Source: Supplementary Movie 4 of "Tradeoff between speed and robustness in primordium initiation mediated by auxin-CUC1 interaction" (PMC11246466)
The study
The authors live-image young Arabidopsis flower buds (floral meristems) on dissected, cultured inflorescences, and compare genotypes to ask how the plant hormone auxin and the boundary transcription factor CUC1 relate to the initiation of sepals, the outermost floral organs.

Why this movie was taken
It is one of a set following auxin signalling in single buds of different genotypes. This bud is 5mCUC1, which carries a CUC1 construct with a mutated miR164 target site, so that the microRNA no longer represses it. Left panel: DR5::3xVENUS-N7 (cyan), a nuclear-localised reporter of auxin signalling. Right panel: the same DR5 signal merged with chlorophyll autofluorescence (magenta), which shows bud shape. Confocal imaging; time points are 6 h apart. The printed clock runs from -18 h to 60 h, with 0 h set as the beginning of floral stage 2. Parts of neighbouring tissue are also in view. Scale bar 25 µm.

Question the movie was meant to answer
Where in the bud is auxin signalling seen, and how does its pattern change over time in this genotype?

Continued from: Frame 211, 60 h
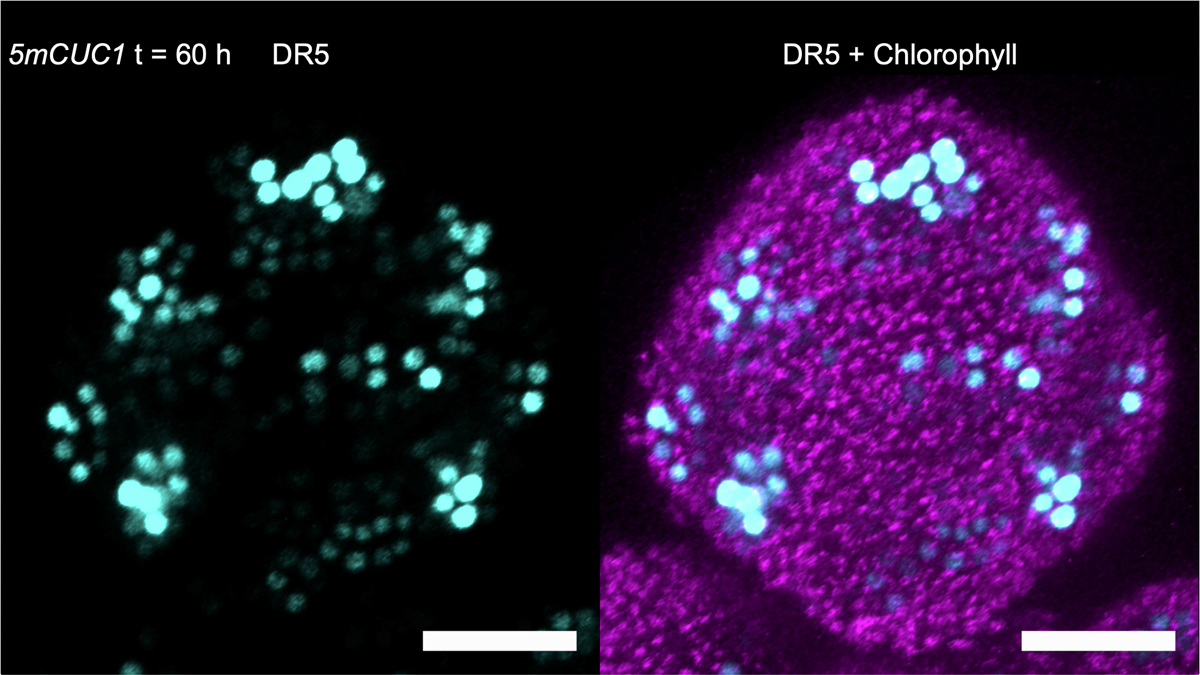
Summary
This floral meristem makes a patterned auxin response while growing from a small dome into a broad, angular bud. PIN transport is known to concentrate auxin at sepal sites, but PINs and CUC1 are not visible here, so their roles are inferred. At -18 h only weak flank groups carry DR5; by -12 h two opposite flank domains respond strongly. From 0 to 18 h responses appear at the far rim and near rim, giving four sites around a silent centre. From 24 to 36 h the flanks fade while the far rim strengthens, partly as dividing cells pass reporter to their daughters. At 42 h cells between the far rim and the flanks switch on DR5, and by 48 h so do cells between the flanks and the near rim. Eight uneven sites persist to 60 h, when both flanks have revived at their tips, the near rim is weak and a central row responds. The bud has corners by then, but no separate sepals.

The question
The movie answers the descriptive question clearly for this bud. Auxin response is mostly peripheral: two flank domains (-12 h), four sites (18 h), then additional clusters in the gaps (42 to 60 h) and a late central row (48 to 60 h). The four-site stage shows that spatial order survives in 5mCUC1. The study's wild-type bud makes the same flank-first, fourfold pattern, and its flanks also fade, but its rim sites come later (far about 18 h, near about 30 h), its gaps stay nearly silent and its centre is silent to 60 h. The gap clusters, central row and angular shape therefore distinguish this bud from that control; scattered early cells and flank fading do not. The comparison rests on one bud per genotype, CUC1 is not imaged, and dissection, bud tilt, reporter persistence and saturated nuclei limit the reading of timing and strength.

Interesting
Late gap clusters alternate with the original four sites (42 to 60 h). Bud size alone does not explain them, because the wild-type bud keeps its gaps nearly silent when it is wider than this bud was at 42 h. In Cardamine, 5mCUC1 flowers form DR5 foci in every inter-sepal boundary, whereas Arabidopsis petal sites normally lie inside the sepal whorl (PMC12451245). Arabidopsis with miR164-resistant CUC1 or CUC2 has more petals and fewer sepals (PMC5608315). I therefore favour inter-sepal or petal-site signalling over extra sepals, weakly; following the clusters to organ emergence, with petal and sepal identity reporters, would decide.

This bud may run ahead of wild type. A central row fits the inner-whorl DR5 of late stage 2, before sepals emerge at stage 3 (PMC12092670), and corners have appeared. The lack of separate sepals is shared with the wild-type bud at 60 h, so it is no evidence that CUC1 blocks growth. More buds of each genotype, followed longer with cell-growth maps, would test timing and outgrowth.

Neighbouring cells differ sharply, and bright patches enlarge partly by division. Such cell-to-cell variation in DR5 is largely intrinsic noise in wild type too (PMC12092670). Far-rim daughters remain bright while near-rim descendants dim, suggesting continued DR5 transcription in some lineages. I am moderately confident, because the 6 h steps leave ancestry uncertain. Faster imaging with lineage tracking, plus an auxin-input sensor such as R2D2, could separate auxin level, sensitivity and inherited reporter.

